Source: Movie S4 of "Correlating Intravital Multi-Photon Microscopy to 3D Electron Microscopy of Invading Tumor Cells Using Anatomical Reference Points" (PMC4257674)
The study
The authors inject fluorescent tumour cells under the ear skin of immunodeficient mice, film them in the anaesthetised animal by two-photon microscopy (2PEM), mark the site with a laser, and try to find the same cells again by electron microscopy (EM).

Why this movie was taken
It accompanies Figures 4 and 5 (title card), the case of a grown tumour. D2.0R cells express LifeAct-YPet (green, actin). Evans Blue marks blood vessels (red; some background outside them). Second harmonic signal shows collagen (blue). The edited movie combines a 2PEM z-stack, a time-lapse (120 min, one image every 3 min) and an electron tomogram from a 240 nm section, scale bar 500 nm. In the tomogram, steps are depth, not time; the fibres at top left are collagen. Imaging was 7 days or two weeks after injection (the paper gives both). The exact order and length of the segments are not stated.

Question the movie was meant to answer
What do the shape and actin of a tumour cell do over time in living tissue, and what do the cell and its surroundings look like by EM?

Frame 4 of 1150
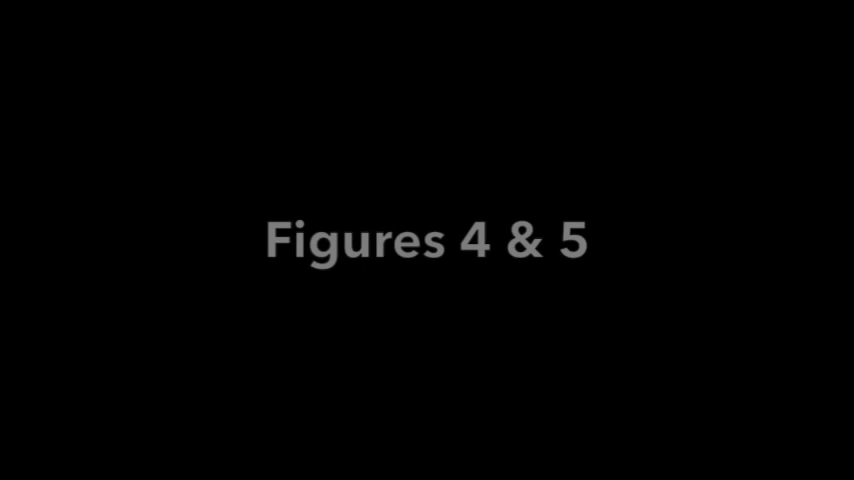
The system is a tumour of D2.0R mouse mammary carcinoma cells that has grown in the ear skin of a living, immunodeficient mouse, where cancer cells, dermal collagen and blood vessels share a thin tissue. In other work D2.0R is known as a weakly metastatic, dormancy-prone line, so vigorous migration cannot be assumed here. Tumour cells generally change shape by polymerising actin under the membrane to push out protrusions, and by contracting actomyosin to retract them, while integrin adhesions and proteases help them grip or open the matrix. LifeAct-YPet binds filamentous actin and so reports where that machinery is concentrated, though it also outlines the whole cell. Evans Blue binds plasma albumin and marks vessels, and some of it escapes into the tissue, as expected where vessels leak. The second harmonic signal comes from ordered fibrillar collagen, without any label.

The experiment asks whether cells at this stage extend, retract or move over two hours, and what membranes, organelles and matrix contacts lie behind that behaviour at EM resolution. The state of the tumour cannot be judged yet: this frame is only the title card for Figures 4 and 5, with no tissue in view.

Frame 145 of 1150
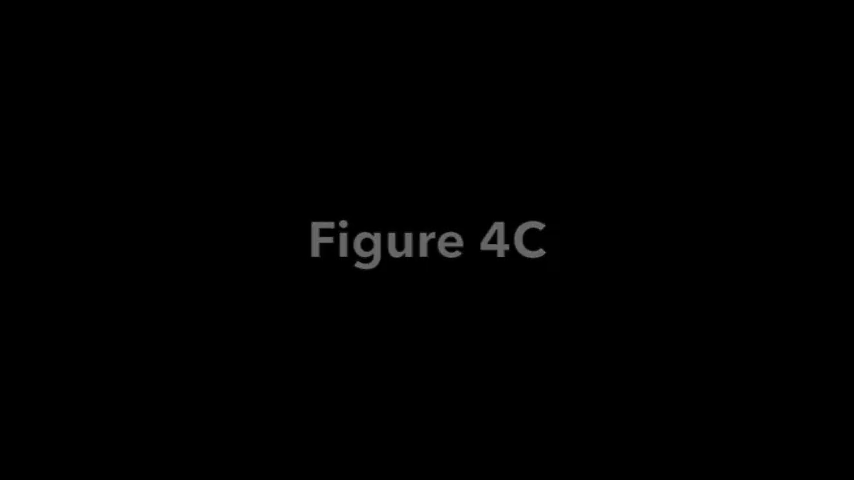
The tumour has still not been shown: only title cards have passed, ending on one for Figure 4C, so nothing can yet be said about how the cells, vessels or collagen behave. The card does not say whether a depth series or the time-lapse comes next, and that matters for the biology. In a z-stack, a cell that appears, lengthens or vanishes is only being cut at another level of the dermis, whereas in the time-lapse the same change could mean actin-driven protrusion, retraction or movement. With one image every 3 min, the time-lapse could follow slow protrusions and cell displacement, but it would probably miss the fastest membrane ruffling or blebbing, which in other cells runs its course within a minute or two.

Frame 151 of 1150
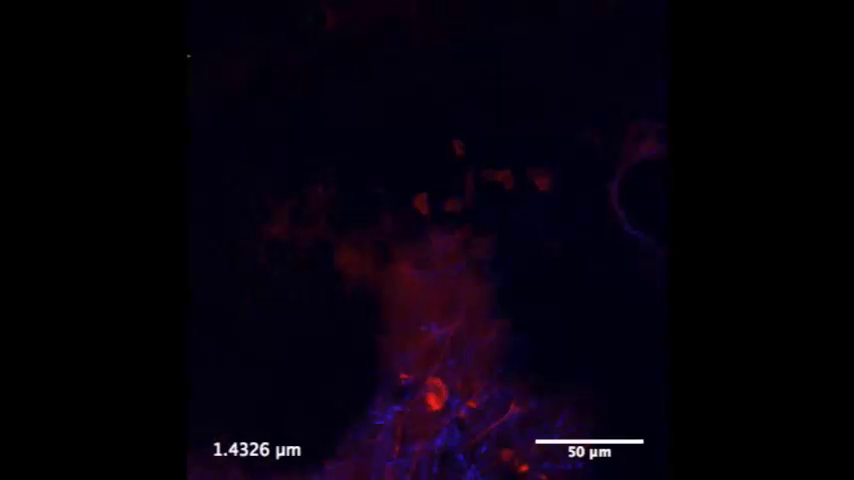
The dermis comes into view without its tumour: this plane holds collagen and Evans Blue but almost no LifeAct-YPet, so the cancer cells probably lie at another level. The label, 1.4326 µm, settles the earlier question: this is the z-stack, so coming changes will show depth rather than movement. It is probably measured from the start of the stack, not the skin surface.

Short collagen fibres run through a haze of Evans Blue, as expected if albumin-bound dye has leaked from vessels and spread through the matrix. The dye is also concentrated in compact bodies roughly 10 µm across, the size of cells. These may be dermal macrophages, which in other tissues take up leaked albumin, though vessel cross-sections or autofluorescent cells are possible. A thin rim with second harmonic signal curves around a dark round space, perhaps a hair follicle in its collagen sheath or a fat cell. The empty areas may simply be where the plane misses this uneven tissue.

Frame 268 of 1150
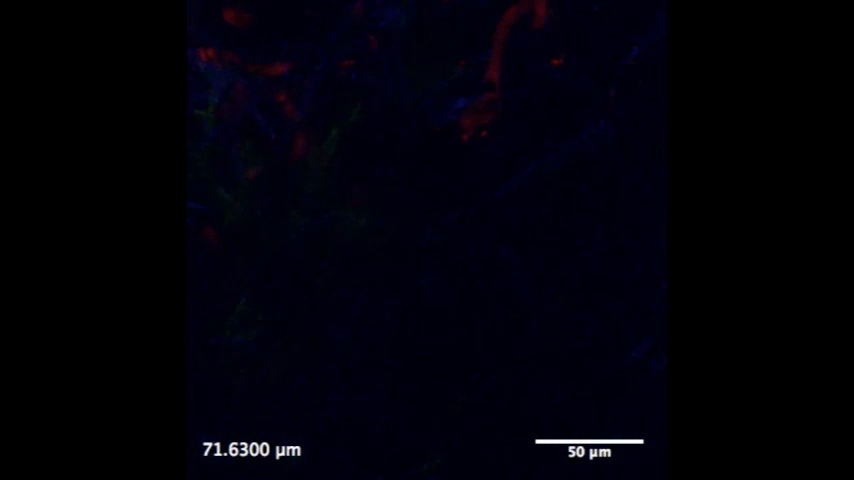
The tumour cells sit inside the vascularised dermis rather than in one compact mass, confirming that the first plane lay above them. LifeAct-YPet first appears at roughly 12–14 µm, and at about 19–23 µm two separate elongated cells point their tapered ends toward each other, one of them next to Evans Blue-filled tissue, with more cells among the collagen below. At about 36 µm, at least two others join end to end in a narrow strand parallel to nearby collagen, its tip against a body filled with Evans Blue, probably a vessel. LifeAct-YPet is strongest at their edges and the boundary between them, so F-actin is mainly cortical. That suits cells under tension and in contact, perhaps guided by fibres as in other invading tumours, but alignment does not show that they migrate.

Branched vessels, mostly about 7–15 µm wide, run close by; their widest parts exceed typical capillaries, so they may be venules or tumour-remodelled vessels. Faint LifeAct-YPet persists at 72 µm, so the tumour extends at least that deep. All signals dim there, probably from light scattering, so dark areas need not lack cells.

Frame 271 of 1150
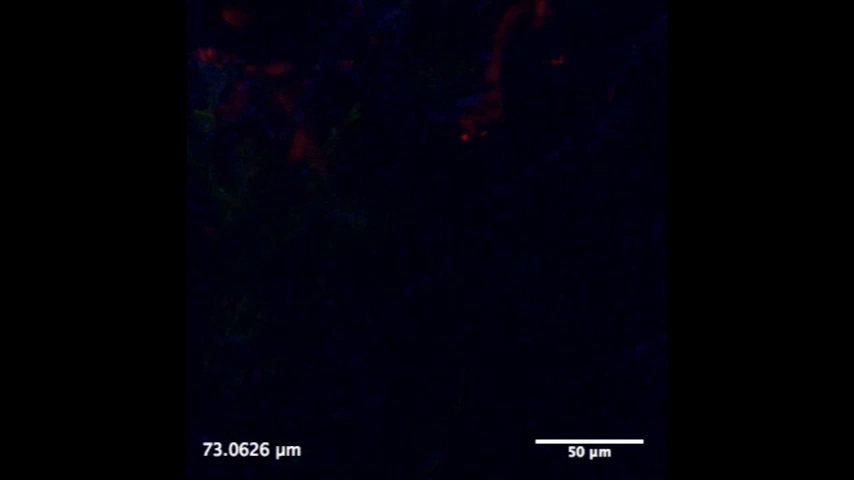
The tumour and its vessels continue into the next plane, only 1.4 µm deeper at about 73 µm. A step this small cuts most of the same cells again, so the differences reflect depth, not movement. An elongated LifeAct-YPet profile now looks broken into two patches, probably because a thin process tilts out of the plane, although two adjoining cells are possible. The Evans Blue body beside it widens into a wedge, as expected where a vessel bends or branches, but a dye-filled cell cannot be excluded. Farther away, faint LifeAct-YPet surrounds a darker centre, which would fit cortical actin around a cell body.

A vessel about 6 µm wide, of capillary calibre, also crosses this level, so the vessels here are not all as broad as those noted higher up. LifeAct-YPet is sparser around it, perhaps because fewer tumour cells lie there, though signal loss at this depth makes that uncertain.

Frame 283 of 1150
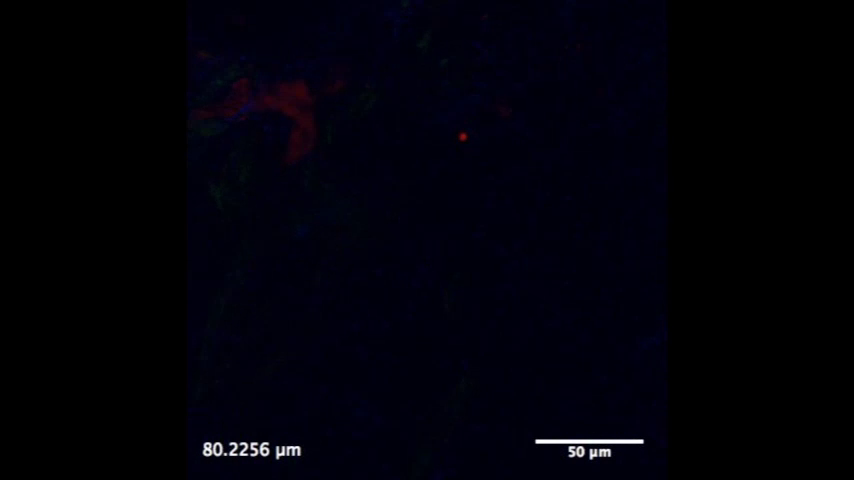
The tumour continues down around a branching vessel. Over about 7 µm of depth, the Evans Blue wedge joins neighbouring dye-filled segments into a curved, branched channel, with arms roughly 10–14 µm wide. This continuity makes the earlier alternative of a dye-filled cell unlikely. A thin collagen strand lies against the vessel where its arms meet, probably perivascular matrix, and LifeAct-YPet-positive tumour cells lie close to its outer side. That closeness could give them oxygen and nutrients, but no cell is seen entering the vessel.

The nearby capillary leaves the plane, while a spot about 4 µm wide at its end stays in place through the lower planes. It may be the capillary turning downward, though a dye-laden cell or axial blur of a bright object could look the same.

Farther from the vessel, LifeAct-YPet now traces a slender profile roughly 60 µm long, either one stretched cell or several end to end. It comes into view with depth, so it is not evidence of elongation.

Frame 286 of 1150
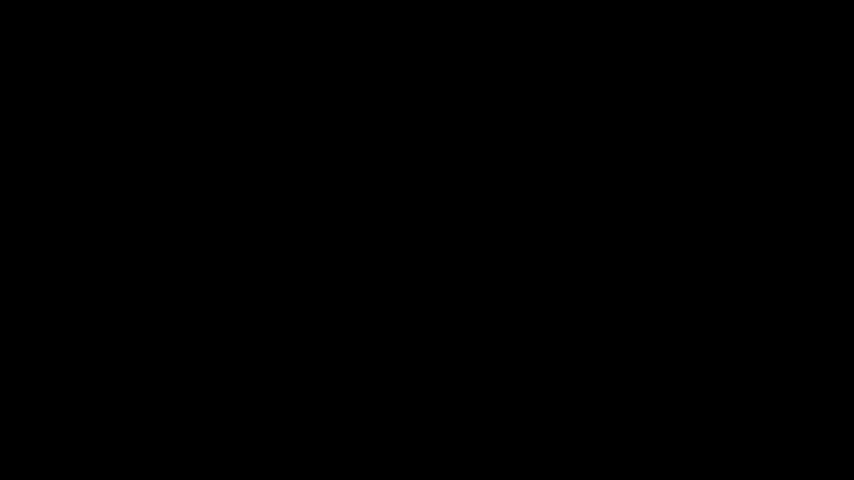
The tumour has not changed: the depth series has cut to black, and collagen, Evans Blue and LifeAct-YPet vanish together within a frame. Cell death, dye clearance or matrix loss could not do this, so it is an edit between segments. The last readable plane, at about 80 µm, still held tumour cells beside a perfused vessel. It therefore marks where the series stops, not the lower border of the tumour.

The stack has shown how the tissue is arranged: elongated cancer cells, some joined end to end, are spread among collagen and branching vessels over tens of micrometres of depth. This fits infiltration of the dermis, but the cells could also have grown where they were injected, and a single stack cannot separate the two. Only the time-lapse can test whether these cells extend protrusions, retract or change position.

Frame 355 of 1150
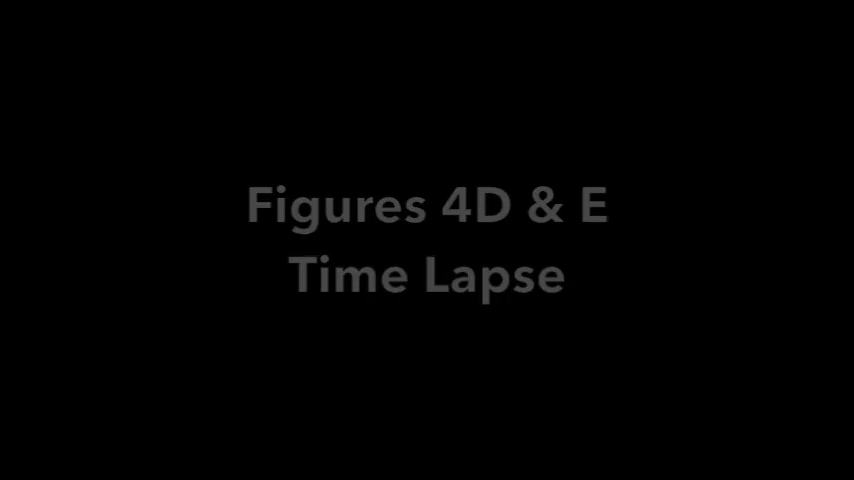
The tumour shows no new behaviour here, because only a title card for the time-lapse of Figures 4D and E has passed. It does change how the next images should be read: differences between them can now reflect what living cells do over 120 min, rather than the level at which the dermis is cut.

If a tumour cell is advancing, LifeAct-YPet should extend at one end and the rear should follow, with the cell shifting relative to collagen and vessels. Protrusions that come and go around a stationary body would instead suggest probing without migration, which is plausible for a line known elsewhere as dormancy-prone. Collagen and vessels moving together with the cells would point to tissue drift, from breathing or swelling for example. A thin process could still tilt or drift out of the imaged depth and look like a retraction.

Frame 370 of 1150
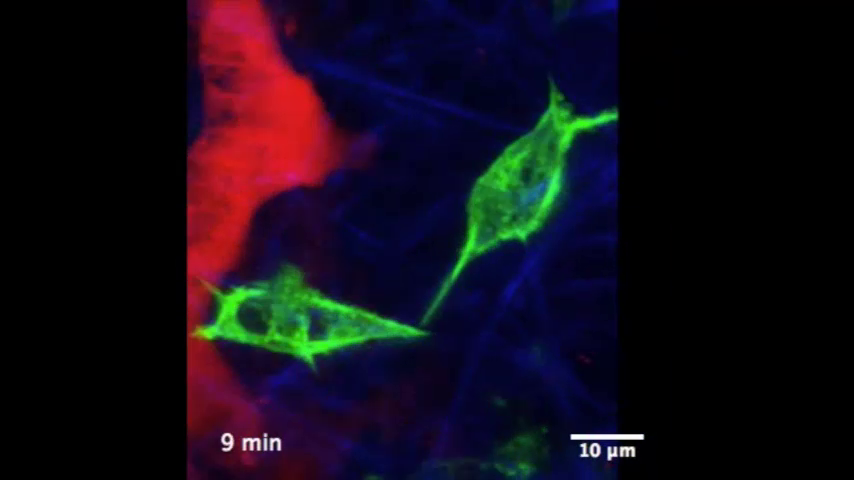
Two tumour cells hold their positions beside the vessel from 3 to 9 min while their actin-rich edges change only slightly. Their bodies keep the same spacing from each other and from the collagen, so neither has migrated.

LifeAct-YPet is concentrated along the cortex and in thin processes, as expected where F-actin supports tension. One cell's roughly 12 µm process ends at its neighbour's pointed tip, possibly a contact or a retained tether, though they could lie at different depths. The neighbour's other end overlaps the vessel border, where a fine spike is clearer by 9 min, and small irregularities appear at the first cell's far end. These may be filopodia or ruffles probing the matrix, but slight focus shifts could explain them. The branch now meeting the image edge is cropped, not extending.

Dark streaks inside the vessel change between time points, probably blood cells excluding Evans Blue as they flow, which suggests perfusion. The neighbour's LifeAct-poor spaces, about 4–5 µm wide, could be vacuoles or parts of the nucleus.

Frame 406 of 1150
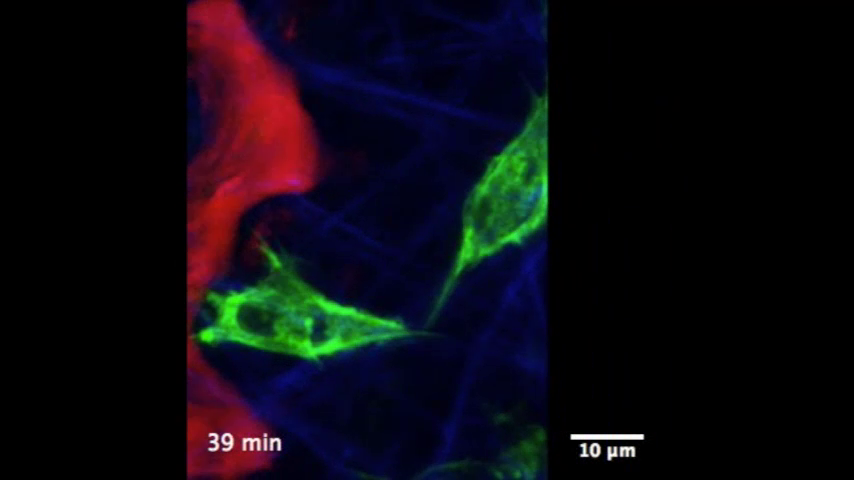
The tumour cell beside the vessel remodels its edge without travelling. Between 9 and 27 min its low hump sharpens into a tapered, LifeAct-rich protrusion reaching roughly 5 µm farther into the space under the vessel's bend; from then to 39 min it mainly brightens, its faint tip gaining perhaps another 1 µm. It persists over many time points, so probably F-actin is polymerising and bundling there rather than flickering in and out of focus.

Over the same minutes the thick part of its pointed end draws back roughly 3 µm, most of it by 24 min, leaving a thin thread past the neighbour's process. This resembles a retraction fibre still anchored to matrix, though the thread also reaches slightly beyond the old tip. The spike at the vessel border is gone by 15 min, so it was transient. The body stays put relative to collagen to within about 1 µm, which suggests probing.

The neighbour's far end is lost to the narrowing field, probably drift correction, not retraction. Evans Blue in the tissue fades steadily, from clearance, bleaching or focus. In the vessel it rises and falls up to about twofold between successive images as the dark streaks shift, which fits flowing blood cells better than loss of dye.

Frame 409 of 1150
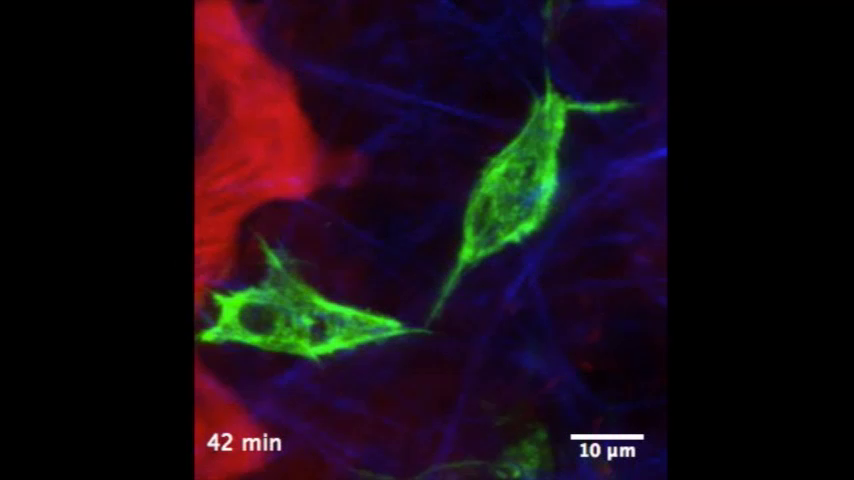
Both tumour cells stay anchored between 39 and 42 min. Their bodies keep their positions relative to the vessel and collagen, and the protrusion under the vessel's bend persists, which strengthens the case for a stable actin bundle.

The field has widened and shows the neighbour's far end intact, supporting the earlier reading that it was cropped rather than retracted. That end narrows to a LifeAct-rich tip with a side process about 10 µm long and a thinner thread leading to faint LifeAct beyond. The side process is not new: at 3 and 6 min it already stood there about 9 µm long. It was thicker then, about 2 µm against little more than 1 µm now, and blunt-tipped, so it has kept its length while slimming and straightening. With its long process at the other end, the cell is probably held by adhesions in several directions.

In the cell beside the vessel, the fine thread ends about 1 µm short of its earlier reach, and the vessel-side end forms a concave edge between two corners, as cortical tension between anchors could produce. The Evans Blue haze in the tissue jumps severalfold in this one step while LifeAct brightens only slightly. That coincides with the reset of the field, so focus or detection probably changed, and new dye leakage is not secure.

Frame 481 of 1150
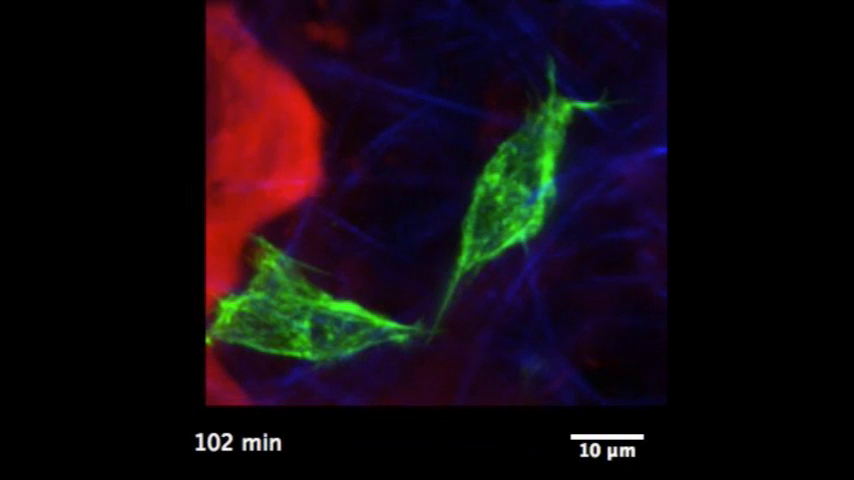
The tumour cell beside the vessel turns its narrow spike into a broader, branched protrusion while its body stays in place. From 42 to 63 min fine LifeAct-rich spikes splay from the spike's base, and by about 75 min they form a fan under the vessel's bend, with roughly twice the LifeAct-rich area of the 42 min spike; it then holds to 102 min. It probably spreads through branched actin growth, with bundles at its edge. The fan reaches hardly farther than the faint tip of the old spike; its point lies at the vessel border for much of this time, so contact is possible but entry is not seen.

The same cell's pointed end, drawn back earlier, splits into prongs from about 54 min, which re-extend to the neighbour's process, so the facing tips meet or overlap again. The neighbour's side process thins, its bright part shortening from about 8 to 5 µm, mostly between 60 and 81 min, and finally ends in a fork, which suggests partial retraction from lingering attachments.

The LifeAct-poor space nearer the vessel gives way to a filament mesh as the vessel's side bulge vanishes, while one nearer the pointed end persists. A drifting focal plane, now nearer the cortex, probably explains this better than vacuole loss, and may exaggerate the fan. Dark patches still change inside the vessel, which fits continuing flow. Both cells remodel without migrating.

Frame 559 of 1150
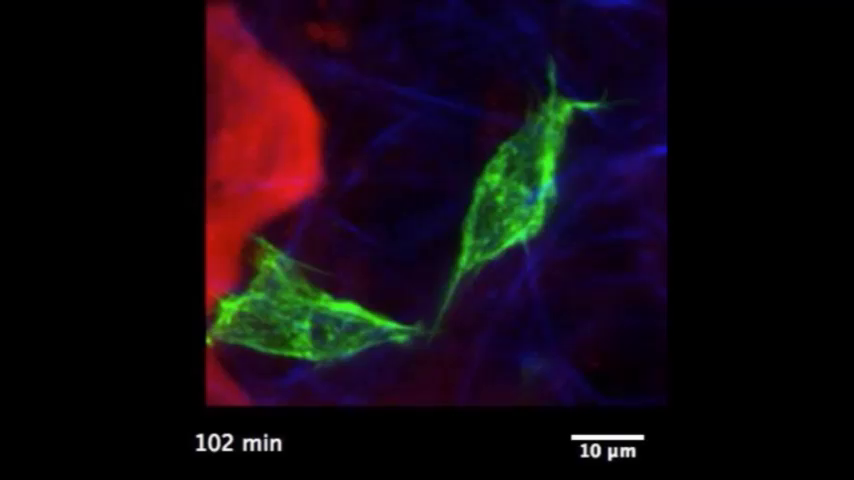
The tumour cells have not changed, because the time-lapse has ended: after a title card for Figures 5H and I, the 102 min image simply returns, so no living time has passed. The fan, the forked far end and the facing tips are therefore the same structures seen again, and their sameness is no further evidence of stability. Imaging is said to have lasted 120 min, but the living sequence shown runs only from 3 to 102 min.

The held view does show how the cell farther from the vessel meets its matrix. A collagen fibre runs onto its flank and overlaps the body, ending in a small LifeAct-poor notch, while a short spike on the same side points toward another fibre. The overlap was already there at 3 min, so the cell has not slid along this fibre. The cell may be folding around the fibre and gripping it through adhesions, but a fibre lying just above or below it would look the same in projection. EM could separate these possibilities if it reaches this spot.

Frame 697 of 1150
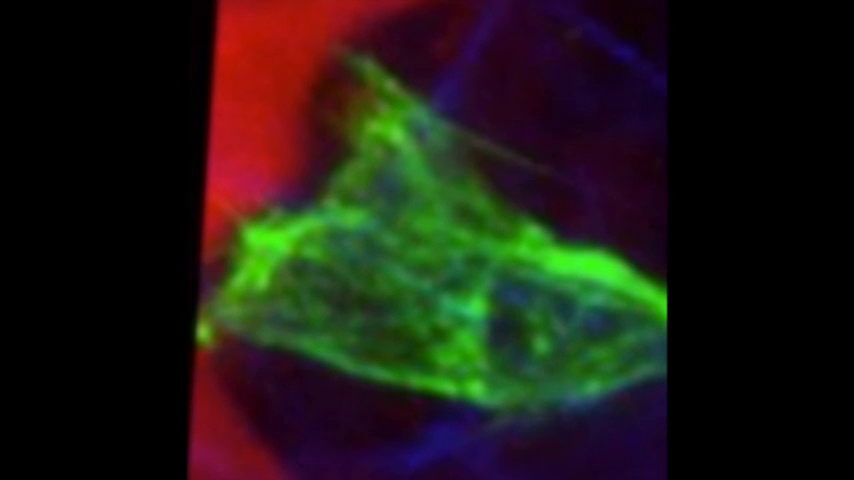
The tumour cells are still held at 102 min: the view only enlarges and tilts toward the cell beside the vessel, so its apparent growth and the loss of its partner from view are neither spreading nor separation.

The closer view clarifies how this cell's actin is organised. A LifeAct-rich cable, about 1–1.5 µm thick, runs along one flank toward the pointed tip, with a thinner one on the opposite flank, joined by a fine mesh. Such edge bundles probably carry actomyosin tension between anchorage sites, while the meshwork fan and its spikes look more like protrusive actin. A LifeAct-poor pocket, roughly 2–3 µm across, lies behind a brighter transverse band, the one that persisted toward the pointed end. It could be part of the nucleus or a vacuole.

The vessel-side corner overlaps the Evans Blue border, but at this resolution that cannot distinguish touching the vessel wall from lying above or below it; EM could.

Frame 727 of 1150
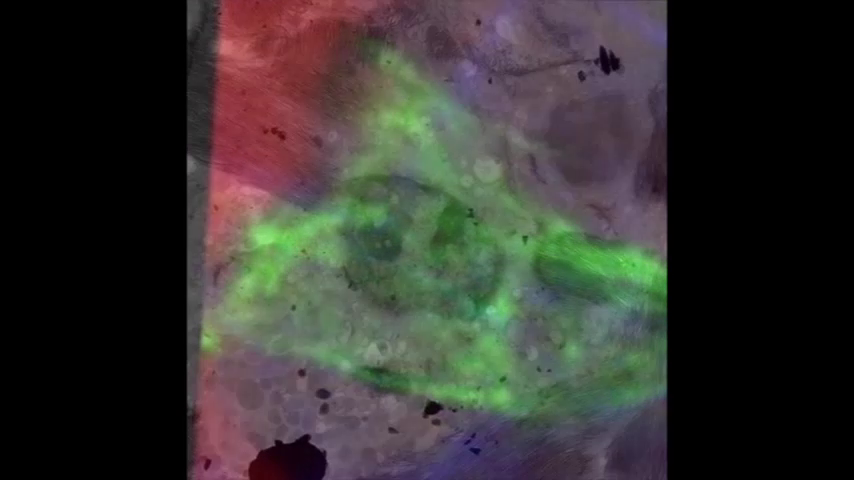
The tumour cell does no further living movement here: its last shape, at 102 min, is being overlaid with EM of the same cell after fixation, so what emerges is ultrastructure. The cell's outline matches the LifeAct-YPet shape well enough to place organelles. A rounded nucleus, roughly 9 µm long and 8 µm wide at the light-microscope scale, appears in mid-cell with dark nucleolus-like bodies, beneath what looked like a continuous actin mesh. That supports the mesh being largely cortical, seen above or below the nucleus. The LifeAct-poor pocket lies outside this nucleus, in vesicle-bearing cytoplasm, so the earlier nuclear reading is unlikely.

Under and beside the thick LifeAct cable, a dark bundle of parallel fibrils runs along the flank. The fibrils can be told apart at this modest magnification, too coarse for single actin filaments, so the bundle is probably collagen pressed into the cell's side, with the actin cable along it. A denser strip near the thinner cable is harder to identify. Collagen-like fibrils also overlap the Evans Blue border, suggesting that matrix separates cell and lumen at this level. Rounded bodies across the opposite flank may belong to a granule-filled neighbour, perhaps a mast cell.

